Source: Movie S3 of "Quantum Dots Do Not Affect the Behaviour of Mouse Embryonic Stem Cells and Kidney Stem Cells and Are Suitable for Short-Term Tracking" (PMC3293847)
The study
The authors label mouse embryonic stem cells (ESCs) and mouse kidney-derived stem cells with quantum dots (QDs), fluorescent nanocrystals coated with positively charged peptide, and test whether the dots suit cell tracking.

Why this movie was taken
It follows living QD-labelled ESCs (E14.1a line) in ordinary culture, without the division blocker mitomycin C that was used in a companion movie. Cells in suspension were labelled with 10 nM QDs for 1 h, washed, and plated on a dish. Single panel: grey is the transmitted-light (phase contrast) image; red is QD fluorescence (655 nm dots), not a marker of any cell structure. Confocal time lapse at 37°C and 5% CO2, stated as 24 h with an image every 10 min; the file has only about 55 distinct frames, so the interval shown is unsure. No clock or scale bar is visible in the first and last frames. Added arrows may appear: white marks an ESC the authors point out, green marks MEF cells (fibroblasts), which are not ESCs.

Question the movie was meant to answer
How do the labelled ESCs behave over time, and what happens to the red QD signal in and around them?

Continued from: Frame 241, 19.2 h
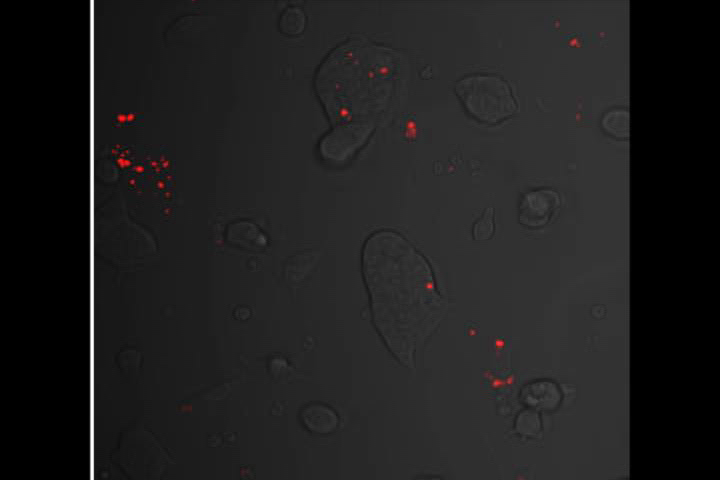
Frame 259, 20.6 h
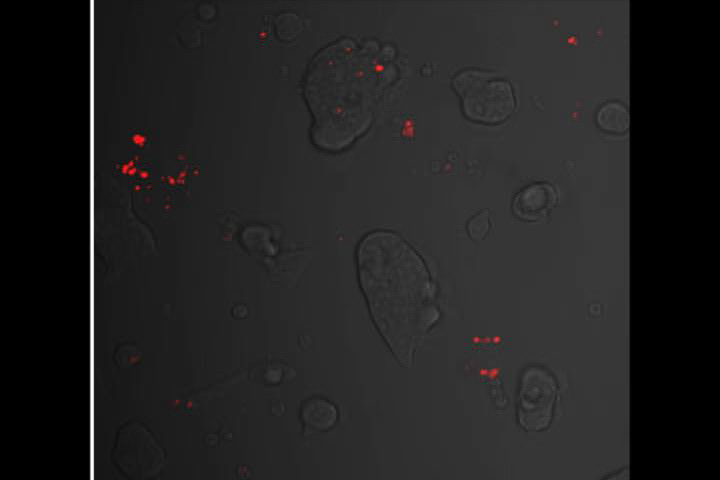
The colony-forming cells keep tightening their contacts. The large upper cell and its partner lose most of their waist and now share one outline, as E-cadherin-driven compaction would produce. By 20.6 h a row of small blebs erupts along the upper cell's free edge, probably cortical contraction forcing cytoplasm through weak spots. The central body likewise bulges out along one flank; its edge punctum left the plane before this, so the bulging didn't cause the loss.

The granular round cell and its smaller partner also merge into one elongated outline. They show no dots and no longer follow the second MEF, weakening the towing idea. That MEF stalls, its vesicles settling into two rows around a gap, probably the nucleus. The dot ahead apparently joins one row, fitting collection or an ordinary MEF vesicle.

The first MEF reverses again, its vesicles shifting back toward its old neighbour after hours of retreat. The neighbour turns lobed again near a thin spread cell. A small round cell shows a punctum from 19.7 h onward, so uptake or a focal shift is possible. At 20.6 h a bright dot lies just outside the ESC marked early on; one sighting can't tell a released dot from a drifting one.

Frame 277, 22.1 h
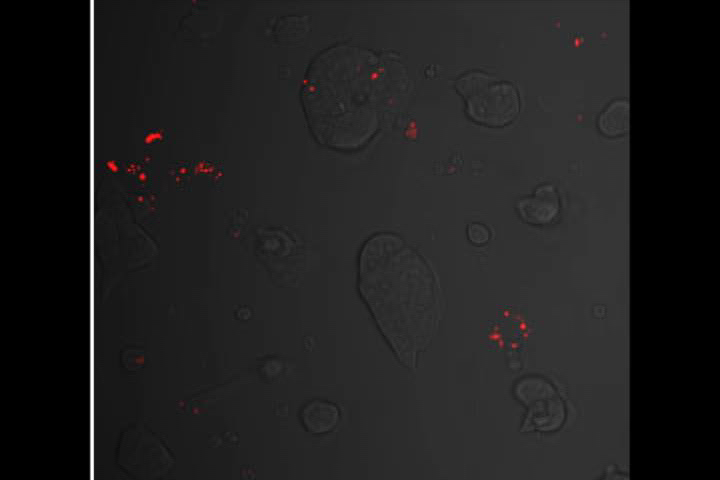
The two largest colonies switch from blebbing to spreading. The large upper cell pulls its blebs back by 21.1 h and lays out a thin, faint sheet on that side, while the central body's bulges give way to a similar thin rim. Actin-driven lamellae probably replace contractile blebs as adhesion to the dish strengthens. Puncta within the upper cell shift, and two appear near its opposite edge by 22.1 h, fitting vesicle transport or a focal shift.

The first MEF stretches both ways: its front vesicles advance while one rear clump moves back and the middle ones lag. Two overlapping cells pulling apart would look similar. The second MEF's two rows close into a ring, strengthening the idea that its vesicles surround a nucleus.

The first MEF's granular neighbour flattens into a round body with a thin skirt, further weakening the apoptosis reading. The elongated granular pair opens a deep notch, so its apparent merging at 20.6 h wasn't stable; the opposite pair also becomes notched, with no clear division.

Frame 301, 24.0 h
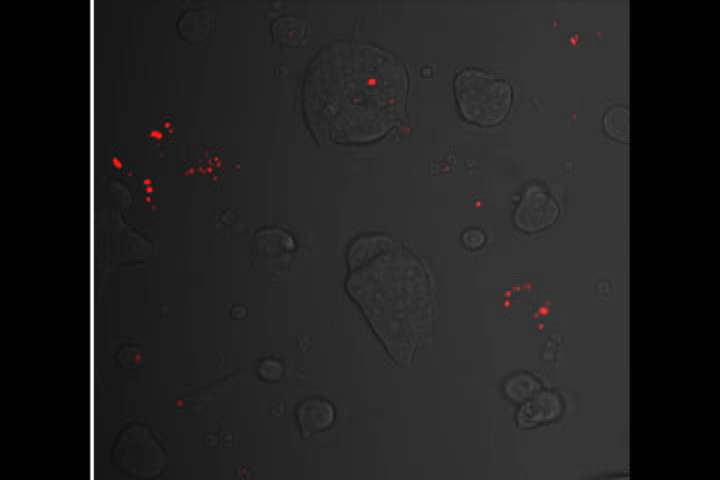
The colonies keep consolidating, but they remain groups of separate cells. A sharp boundary now sets a cap-like cell apart from the rest of the central body, which argues against the fusion I left open at 17.3 h; a division inside the group could also create it. The large upper colony's thin sheet fills out into a firm, rounded border by 23.7 h, as expected if adhesion and cortical tension even out its outline. That border now reaches the long-isolated dot clump, which fades by 24.0 h. The colony may be drawing it in, but its own puncta don't brighten, and the clump faded and recovered once before, so lifting out of the focal plane is likelier than uptake.

The second MEF drifts away from the granular pair, and its vesicle ring opens into two facing groups by 23.0 h. Its nucleus probably lies between them, although early division is possible. The first MEF's front vesicles loosen while its rear clumps persist.

The granular pair's notch deepens into two rounded, touching bodies, consistent with loosening contact or division. Most bright label remains in the MEFs, with no proven transfer to ESCs.

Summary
Mouse ESCs lay sparsely beside fibroblasts (MEFs), changed shape constantly and gradually formed small colonies. Early on, contraction dominated: cells rounded, blebbed and often reversed. The ESC marked by the authors lost most visible dots as it rounded at 2.0 h, then probably divided by 2.5 h, although its two bodies re-merged by 5.0 h.

From 13.4 h, ESC groups joined, probably through E-cadherin. A smooth upper cell and a blebbing neighbour became one rounded body by 14.4 h, which the large upper cell or group met by 16.9 h, and two central bodies merged by 17.3 h. At 21–22 h, blebs gave way to thin spreading margins; by 24.0 h a boundary within the central body suggested separate cells.

The MEFs behaved differently. Nearly invisible in outline, they migrated with many bright puncta, probably endosomes or lysosomes, which rearranged around dot-poor gaps that were probably nuclei. The first MEF moved in until about 9 h, retreated until about 19 h, then turned back. Most ESCs showed few or fluctuating puncta.

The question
Partly. Labelled ESCs stay active and form groups, and most hold little visible label. The marked ESC's signal is steady to 1.5 h and almost gone at 2.0 h. Puncta return only briefly, at 4.9, 6.6 and 13.4 h, to about a fifth of the first signal or less, so some label was merely out of plane. It never regains more, even after the cell flattens near 21 h, so real loss or dilution is likely too. A lone dot stayed equally bright for over 18 h, which argues against bleaching.

The first MEF's signal stays about level from 2.0 to 24.0 h. This contrast matches work on another mouse ESC line, in which loss was mostly not due to division and dots from ESC medium could label MEFs (PMC2876065). Whether that happened here isn't resolved: one plane misses vesicles, few divisions are convincing, and no release or transfer was clearly seen.

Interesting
1. Cells gather dots from the dish. A dot still for 9 h jumps onto the central ESC body at 9.5 h and is gone by 10.0 h. A second vanishes at 19.2 h as a similar dot appears nearer the second MEF. The large upper cell tugs a clump at 5.4–6.6 h but lets it slip back; that clump's later fading resembles an earlier, reversible one. Moderate confidence for binding, low for uptake. Test: unlabelled cells on deposited dots, with or without endocytosis inhibitors, in z-stacks.

2. Dots at the tip of the lower cell's thin process come in by 9.0 h and travel out again, beyond their starting point, by 24.0 h. They ride the process rather than being shed, although its base stops short of the cell from about 14 h, so it may be another cell's. Moderate confidence. Test: membrane dye with z-stacks.

3. The first MEF's neighbour repeatedly fragments, then smooths and flattens by 22.1 h. In the division-blocked companion movie, a labelled cell near the marked dying ones instead shrinks and keeps its dots. Blebbing here may be survivable contractile stress. Moderate confidence, since identity is hard to track. Test: ROCK inhibitor plus a live caspase reporter.

